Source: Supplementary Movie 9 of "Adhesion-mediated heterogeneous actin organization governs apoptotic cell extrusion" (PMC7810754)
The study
The authors use a UV laser to trigger apoptosis in single cells of MDCK (dog kidney epithelial) monolayers, and test how cell-cell and cell-substrate adhesion affect the neighbours' behaviour and the removal of the dying cell.

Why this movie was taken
It combines altered cell-cell junctions with a substrate area cells cannot adhere to. The cells are α-catenin-knockdown MDCK rescued with GFP-α-catenin-ΔMod, a mutant lacking the vinculin-binding modulatory domain (aa 396-631) that binds vinculin constitutively; it is used to strengthen junctions. Green: GFP-α-catenin-ΔMod, which marks cell-cell contacts. Magenta: mApple-actin, not equally bright in all cells. The targeted cell lies over a round non-adhesive patch 25 µm across in a fibronectin-coated surface; the drawn circle matches that size and presumably marks the patch edge. Single panel, confocal maximum projection from the basal plane to +6 µm. Printed clock 0 to 228 min, 58 frames, so about 4 min apart. Scale bar 10 µm.

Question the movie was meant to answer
With this α-catenin mutant, what happens to the dying cell and its neighbours over the patch, and how do actin and α-catenin at cell contacts change with time, if at all?

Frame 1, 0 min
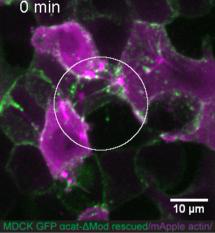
An MDCK monolayer is a sheet of epithelial cells joined by E-cadherin junctions, in which β-catenin and α-catenin link cadherin to actin, and held down by integrins on fibronectin. In such sheets, neighbours usually expel a dying cell by crawling beneath it with lamellipodia and by tightening a multicellular actomyosin cable around it. Over the 25 µm patch crawling loses its foothold, so closure should depend more on tension passed through junctions. α-Catenin normally exposes its vinculin site only under load; ΔMod binds vinculin constitutively, so the experiment asks whether reinforced junctions help when the substrate cannot.

At the start, several cells meet over the patch, around an area about 14 µm across that is almost empty of both reporters. This is probably the targeted cell, expressing little of either, though a gap cannot be excluded. No labelled contact separates it from the equally dark cell on its right, so its border there is unknown. Nothing yet shows apoptotic blebbing or shrinkage. The neighbours already concentrate actin where they border the patch interior, with ΔMod overlapping it in bright clusters, and thin strands carrying both span the upper part of the patch. ΔMod is thin and continuous at many outlying contacts but punctate here, so junctional complexes are clustered over the patch; clustering alone does not report load. Actin brightness between cells partly reflects expression, so changes within one cell will be more telling.

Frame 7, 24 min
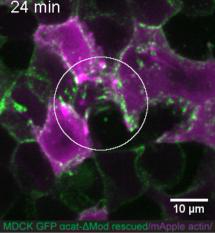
The neighbours begin moving in on the nearly unlabelled area, unevenly and with no purse-string visible. The neighbour on its right flank advances steadily, its tip reaching about 4 µm further in and narrowing the area to roughly 10 µm. ΔMod clusters build up along that edge and especially at its tip, while actin there does not rise to match and the bright actin focus further up the edge dims. So the junctional pool is probably being gathered or remodelled as the edge moves; whether it is pulled or pushed by the cell behind cannot be told.

The neighbour above draws its patch-facing border into a corner, condensing actin into one focus, which suggests local contraction. The long strands across the upper patch give way to short ΔMod streaks, so that bridge is being reorganised. Actin remains in separate patches rather than a closed ring.

One ΔMod spot stays inside the area, favouring a weakly expressing cell over a gap. No apoptotic blebbing is visible, though so little reporter could hide it.

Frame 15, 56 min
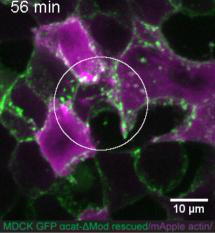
The dying cell is not being removed quickly: after the faster start, the nearly unlabelled area narrows only from about 10 to 8.5 µm, mostly by 44 min, and then holds. Its ΔMod spot is still inside, and no closed actin ring has formed. What progresses is the right-flank contact. Its broad, clustered edge gradually draws out into a thin, straight ΔMod line, and its tip slides another 2-3 µm along the area, thinning to a spike. Straightening suggests the contact is now under tension, probably pulled lengthwise, though squeezing by the dark cell behind it is also possible. Actin still does not build up along it.

Actin instead regroups locally. The upper neighbour's corner focus spreads early into a short band along its patch-facing border, then gains ΔMod-rich spots, while its edge barely advances. The left neighbour's lower edge focus fades late. The ΔMod streaks in the upper patch clear from the left and persist as puncta near the right-flank contact, so the bridge is still being remodelled, not tightening into a purse-string.

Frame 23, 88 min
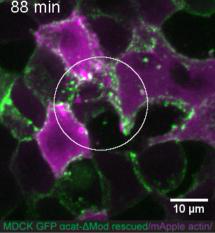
The neighbours' advance stalls. The nearly unlabelled area stays about 8-9 µm wide with its ΔMod spot inside, and the right-flank tip no longer slides forward. From about 68-72 min its taut ΔMod line loosens into a curved, beaded contact ending in a blunt cluster, so lengthwise tension has probably eased and junctional complexes have gathered at the tip. Over non-adhesive substrate the neighbour may have no new anchorage to exploit. The base of the area is stalled too: the left neighbour's lower corner and the ΔMod-rich end of the contact below stay about 11 µm apart.

Remodelling continues beside this area. In the dim-actin region near the patch centre, the short actin strand gives way to a compact spot, which lasts and drifts toward the left neighbour. By 84-88 min a faint arc with ΔMod puncta outlines a rounded profile beneath the upper neighbour, perhaps a contact seen obliquely or a small fragment. The left neighbour regains an actin focus on its flank, but actin forms no continuous ring.

The unlabelled area shows no apoptotic change, although so little reporter could hide it.

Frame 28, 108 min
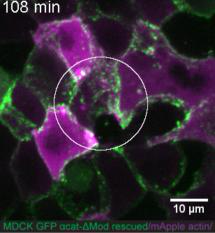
The stalled closure resumes from a new side: neighbours now converge on the base of the nearly unlabelled area. The ΔMod-rich end of the contact below the patch moves first, from about 92 min, and is drawn 3-4 µm inward by 108 min. At 100 min the left neighbour's lower corner follows with a quick step of 2-3 µm within one 4-min interval, first as a faint actin lip, and by 108 min packs actin and ΔMod at its tip. The distance between these two points roughly halves, from about 11 to 5-6 µm. Local junctional contraction probably contributes, but a step that abrupt also fits protrusion. The right-flank tip does not join in; it draws back about 2 µm late.

On the patch's left side, scattered ΔMod puncta align into a strip between the upper and left neighbours' actin foci, suggesting contact consolidation. Actin still forms no complete ring.

The arc around the rounded profile sharpens into a thin line, then breaks up by 104 min into speckles, so it was a transient structure, either a short-lived contact or a fragment that left the imaged depth.

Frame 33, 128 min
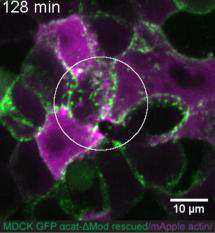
Closure of the nearly unlabelled area now speeds up. It shrinks from about 7-9 µm to 4-5 µm across, mostly by 116 min, and rounds into a compact dark body, then narrows only slowly. Rounding suggests tension along its margin, although a condensing target cell would also round up. The dim-actin cell over the patch centre drives much of this by extending 2-3 µm toward it, while the left neighbour brings its actin-rich tip in from the side. The contact below also moves about 1.5 µm toward it from 124 min. The right-flank wedge retracts another 2 µm and flattens.

With little foothold here, the dim cell is probably carried by its junctions: beside the left neighbours, scattered ΔMod puncta align into a line by 116-120 min, and its right contact stays ΔMod-rich. By 124-128 min, actin runs from the left tip over the top of the dark body and along the right wedge. This arc covers the actin-expressing neighbours' side; the remaining margin borders cells with too little mApple-actin to show whether it closes into a ring.

The dim region behaves as an intact, spreading cell, though puncta accumulate within its outline, and the unlabelled area remains the better candidate for the target's footprint. Apical expulsion is unseen.

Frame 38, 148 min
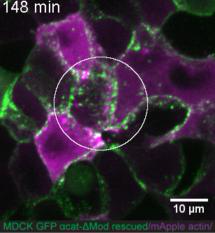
The neighbours nearly seal the unlabelled area, now mainly from above. Its upper margin creeps down by about 1 µm until 144 min, then drops roughly another 2 µm by 148 min, flattening the rounded opening into a wedge-like slit. From about 136-140 min, ΔMod and actin spread along this margin between the left tip and right-flank contact, and a thin actin line remains. This is probably a local contractile or reinforced edge pulling the central cell down. It is still a partial arc, and spreading by that cell could contribute.

The left neighbour's actin changes from a compact tip focus to a broader cluster, while its upper focus dims, suggesting redistribution toward the closing site.

The central cell gains a clearer outline: ΔMod lines up along its left and upper borders, and its right contact resolves into a ΔMod line with an actin-rich strip on its inner side. Its internal puncta briefly cluster, then disperse. This supports junction maturation in an intact cell; extrusion itself remains unseen.

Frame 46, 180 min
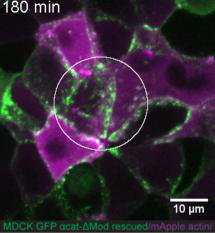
The neighbours complete the near-closure of the unlabelled area, and its slit collapses into a point where several contacts meet, like a small rosette. Most of this happens by 160 min: the slit falls from about 3 to 1-2 µm high, the central cell's right contact extends 2-3 µm downward, and the right-flank contact slides roughly 4-5 µm inward. This brings the actin-expressing cell between them to a narrow wedge ending at the vertex. Actin signal appears in the remaining dark spot from about 152 min, probably because neighbours reach over or under it, although a spot this small also picks up blur from their bright edges.

The converging contacts straighten, and ΔMod brightens along the lower part of the central cell's right contact, suggesting tension focused on the vertex. The left neighbour keeps its actin cluster there and spreads it along its border with the central cell, probably anchoring the pull. Closure therefore looks like local junctional convergence, with no full purse-string visible, although protrusion may contribute.

A short ΔMod streak persists within the central cell's outline, perhaps a remnant or overlapping contact. The target's fate remains unseen; expulsion above the imaged depth is possible.

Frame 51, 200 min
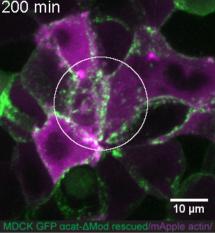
The cells over the patch have stopped closing and are adjusting their shared contacts. The vertex persists as a multicellular meeting point, with a tiny dim spot still unsealed. The central cell's right contact shifts about 1.5 µm leftward, narrowing that cell, while the actin-expressing neighbour on its right broadens its wedge tip, so the two ΔMod-rich contact ends spread apart slightly. This suggests the pull on the vertex is rebalancing or easing rather than tightening further. The left neighbour keeps its actin cluster there, extending it down its lower border late on.

At the top of the patch, the right neighbour's contact with the dark cell above resolves from 184 min into a thin line joining the central cell's right contact, probably a new stable tricellular junction. The upper neighbour's actin bar compacts into a round focus.

The central cell's left ΔMod border sharpens, then breaks into puncta at 200 min. In that same 4-min step actin signal within this cell's outline nearly doubles, while the surrounding cells do not brighten. The change is therefore local: early cortical remodelling, a neighbour spreading over or under the cell, or a rise of this cell into the imaged depth. No blebbing or expulsion is visible.

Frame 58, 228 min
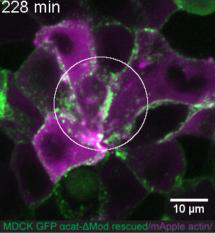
The cells over the patch now consolidate their junctions and reinforce the vertex. The central cell's right contact starts as a broad, beaded ΔMod band, then condenses between 212 and 224 min from about 3 µm wide to 1.5-2 µm, a dense, straight bar. Actin there rises too, less steeply, mainly along the bar's inner side. This suggests complexes clustering under tension, although a slanted contact turning upright would look similar in projection. Its left border straightens too, while ΔMod puncta gather just outside it.

At 208-212 min the lower end of the right contact folds into a small actin-ΔMod loop, about 2 µm across, beside the dim spot. By 216-220 min it has compacted into a bright line at the vertex that nearly covers that spot. The left neighbour loses its sharp border with the central cell in the same period as actin spreads there. Local contractility has probably risen, although spreading of the left neighbour beneath or over the central cell would also bring actin here. The upper neighbour's actin focus disperses, and no large actin ring is visible.

The central cell keeps most of its raised actin signal, so that change lasts. Its internal strand disappears by 228 min, and a rounded dim area, probably its nucleus, becomes clearer, which supports an intact cell. The patch ends nearly sealed, but the target's expulsion was never seen.

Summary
MDCK cells are coupled through cadherin-catenin junctions to contractile actin and grip fibronectin through integrins. Over the patch, neighbours probably relied largely on forces passed through junctions, because they had little foothold for crawling. An almost unlabelled area, probably the target's footprint, narrowed from about 14 to 10 µm by 24 min and to 8-9 µm by 44-56 min as the right-flank contact slid inward, then stalled until 88 min as that contact loosened. From 92 min the contact below moved toward its base, the left neighbour's corner stepped in at 100 min, the central cell extended toward it, and by 116 min it was a round body of 4-5 µm. By 148 min it was a slit, and by 160-180 min nearly a point where several contacts met. Junctions adjusted at 200 min, when actin signal over the central cell rose abruptly and stayed raised. By 228 min, actin and ΔMod had reinforced this vertex, and the central cell's right contact had become a dense ΔMod bar. Closure was slow, uneven and local, and the central cell stayed over the patch, apparently intact.

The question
The movie answers this partly. Neighbours nearly closed the unlabelled area over about three hours (0, 56, 128, 180 min), but its identity as the target is inferred: apoptotic blebbing and expulsion were never seen, and the apical space lies partly outside the imaged depth. Actin moved between local foci, formed an arc along the actin-expressing neighbours from 124-128 min, a small loop at the vertex at 208-212 min, and a concentrated line there by 228 min. No complete ring was visible, but the other margin borders cells too dim in mApple-actin to exclude one. ΔMod changed from scattered puncta to aligned lines and a dense bar (128, 180, 228 min). The companion movies give loose comparisons. A ΔMod example filmed without a marked patch closed in about 54 min; α-catenin-knockdown cells over a smaller 15 µm patch still held their caspase-3-positive cell at 210 min; E-cadherin-labelled wild-type cells on a 30 µm patch still had an open hole at almost 6 h. These fit a slowing effect of the patch and a helpful effect of ΔMod, but they are single examples with differing patch sizes and imaging, so neither effect can be isolated.

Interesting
First, closure advanced, stalled, then resumed from another side, with the contact below moving before the left neighbour's corner. Junctions may need to recruit new pulling partners when one contact loses tension. Keratinocyte sheets closing non-adhesive gaps also start slowly, relax intermittently and need α-catenin (PMC4309897). The timing here is clear, the cause speculative. Ablating single contacts while imaging myosin, with cell membranes labelled, would separate pulling from protrusion.

Second, ΔMod and actin changed unequally: the straightening right-flank contact (56 min) gained little actin, and the dense bar (228 min) gained less actin than its ΔMod brightness suggests, whereas the vertex held both strongly. Clusters might recruit vinculin without much extra actin, although uneven mApple-actin expression or contact tilt could mislead. I am moderately confident in the pattern. Phalloidin and vinculin staining, three-dimensional imaging and recoil after ablation would test this.

Third, the multicellular vertex persisted from about 160 to 228 min without visibly resolving. Constitutive vinculin binding may stabilise it, or resolution may simply be slow, since fourfold vertices are often transiently stable in epithelia (PMC11500814). Persistence is fairly certain, its cause is not. Longer movies comparing wild-type and ΔMod cells, on and off patches, would tell.

